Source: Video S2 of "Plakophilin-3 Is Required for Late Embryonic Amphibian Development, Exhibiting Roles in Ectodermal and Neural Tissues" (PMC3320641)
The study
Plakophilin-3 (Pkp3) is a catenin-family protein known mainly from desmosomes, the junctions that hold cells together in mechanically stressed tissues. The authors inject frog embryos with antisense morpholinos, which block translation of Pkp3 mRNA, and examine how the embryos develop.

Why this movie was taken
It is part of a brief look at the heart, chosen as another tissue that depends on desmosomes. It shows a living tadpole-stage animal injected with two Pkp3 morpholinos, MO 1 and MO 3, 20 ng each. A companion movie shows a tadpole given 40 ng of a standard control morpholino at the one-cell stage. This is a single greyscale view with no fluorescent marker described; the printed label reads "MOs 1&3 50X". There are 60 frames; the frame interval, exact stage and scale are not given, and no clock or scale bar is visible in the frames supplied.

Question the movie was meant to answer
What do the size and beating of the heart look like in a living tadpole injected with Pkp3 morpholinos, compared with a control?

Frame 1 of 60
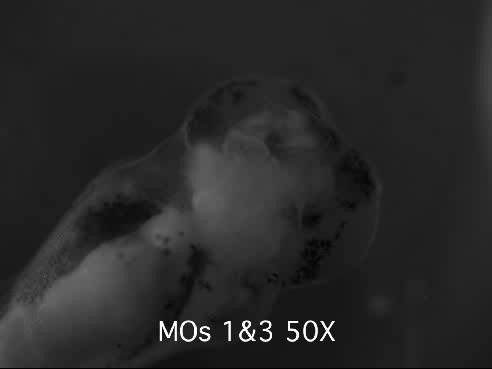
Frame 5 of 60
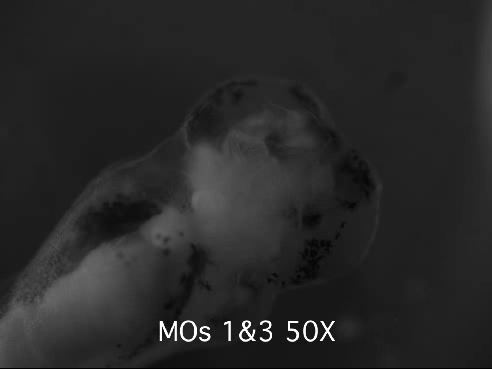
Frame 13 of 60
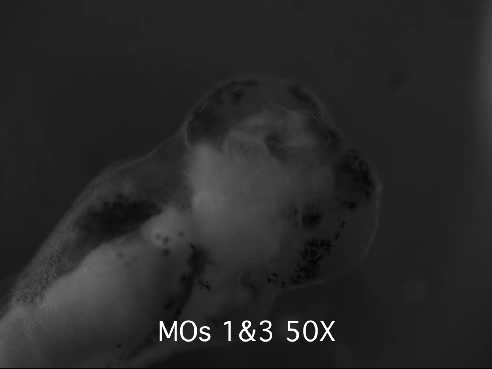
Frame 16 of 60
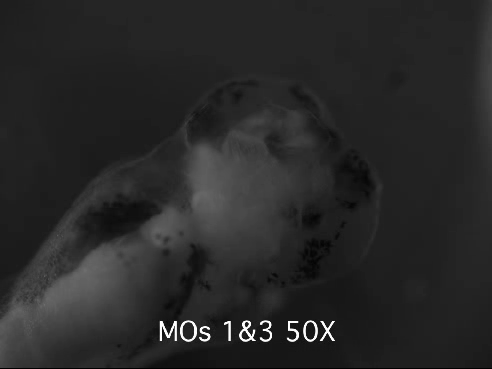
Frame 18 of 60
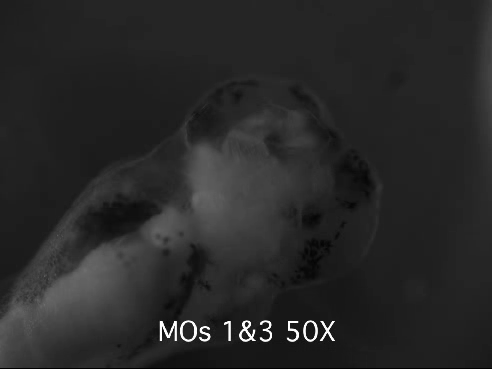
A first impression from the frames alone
Very small heart stroke on a steady rhythm. The bulge's gut-facing edge draws in about ten times (near frames 2, 7, 13, 20, 26, 32, 39, 44, 50 and 56). These times stay within about one frame of an even six-frame spacing, so the spread of five to seven frames may be reading error, not arrhythmia. The edge moves only a few percent of the bulge's visible width. The rhythm therefore looks sound while the output or visible size looks poor. Inference: if Pkp3 loss acts on the heart, it may act on chamber growth, on transmission of force between cells or through general ill health, more than on pacemaking or conduction. A heart partly buried in opaque tissue would give the same view.

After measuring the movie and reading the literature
Small frog heart beats weakly and slowly
In the one Pkp3-depleted tadpole filmed, the heart twitches about ten times with a very small visible stroke, but it beats about three times less often per frame than in the one control tadpole, so its rhythm cannot be called normal; the authors had already reported a small, slow heart.

Three things cannot be tested here: the true beat rate, because neither movie has a clock; a matched stroke, because tracking the control wall failed; and cause, because there is one morphant and one control. 

The first reader described a rounded bulge, probably the heart, twitching about ten times with a tiny stroke. All ten twitches are there. A small patch at the rear of the pale head tissue is the one place with a clear rhythm, repeating every 6.2 frames at the frames listed. The animal hardly drifts, and static tissue gives a far smaller signal. The outer edge moves about 1-1.4 px and a contour just inside about 2.4 px. The stroke looks small, but its size depends on the contour, static edges nearby were noisier than the heart edge, and most of the organ is hidden.

The interpretation fares less well. The reader judged the rhythm sound and argued that Pkp3 loss might spare pacemaking, without measuring the control. There, a larger heart with two alternating chambers is plain, beating about every 2.1 frames. If the movies share a frame interval, this morphant beats roughly three times more slowly. The control lies so close to the sampling limit that its rate is uncertain. Slow pacemaking, conduction, delayed development and ill health all remain open.

The beat spacing is not purely reading error: scatter is about 0.6 frame, against at most 0.16 expected from pixel noise. But most of it comes from one excursion, and the control fits a fixed rhythm no better. Uneven frame capture or ordinary variation would do, so I do not claim arrhythmia.

Poor visible size is supported for this pair: the beating area is 0.17-0.43 of the control's, depending on threshold. Angle, focus and head size differ, so this is not a chamber measurement. 

The source paper already states that surviving morphants have grossly reduced hearts and a slower beat, citing these two movies. I found no stroke or regularity measurement in the passages read or figures viewed. Slow hearts also follow loss of other desmosome proteins in zebrafish. The finding is an accurate description of a known phenotype, with an interpretation that the control movie largely undercuts. A selective loss of stroke would need time-stamped imaging of many stage-matched animals.

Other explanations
1. Sound pacemaking with a selectively weak stroke (first reader). For: one clear spectral peak; fixed-frequency fit as good as the control's. Against: about one third of the control's rate per frame; no matched stroke. About 7%. 
2. Normal heart hidden by opaque tissue and angle. For: only one wall is clear and the view differs. Against: does not explain the slower beat. Probably contributes; about 10% as the full account. 
3. Different frame intervals or aliasing make the rate difference false. For: no clock; the control is near the sampling limit and its file starts with black spliced frames. Against: the authors report slowing; the morphant edge moves in faster than out (mean step 0.46 versus 0.39 px), which is weak evidence. About 8%. 
4. True arrhythmia, a separate question from 1-3. For: scatter well above pixel noise. Against: mostly one excursion at frames 33-43, unknown frame regularity, and a similar misfit in the control. A drifting particle gave no usable clock (rho -0.05). Not supported as a morphant effect.

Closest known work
Nearest: PMC3320641 (opened): the same animal, described as having a small, slow heart. Left as new: only rough numbers for stroke and beat spacing in one animal. 
PMC3903613 (opened at passages): same group and morpholino, restates heart defects; the passages read give no stroke or rhythm. 
PMC10700616 (opened at passages): zebrafish desmoplakin knock-outs have cardiac alterations and slow hearts; it cites slow hearts after transient jup, pkp2, dsc2 and dsp knock-down and raises a pacemaker role. Different genes and species, same kind of effect. 
PMC12155070 (opened at passages): Pkp3 knock-down in Xenopus ciliated cells; no heart passage was returned. 
PMC8828557 (abstract only): PKP2 deficiency reduces contractility in human heart cells; different family member.

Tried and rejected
Whole-body motion as the source: drift at most 0.2 px. Drifting particle as the source: separate, aperiodic path. Pixel noise as the source of the interval scatter: too small. Morphant-specific arrhythmia: not supported after the control fit. Control atrial rim stroke: tracker jumped between contours (254-267 px), discarded. Static-edge amplitude controls: noisier than the heart edge, so amplitude is hedged. Particle speed as a clock: uninformative.

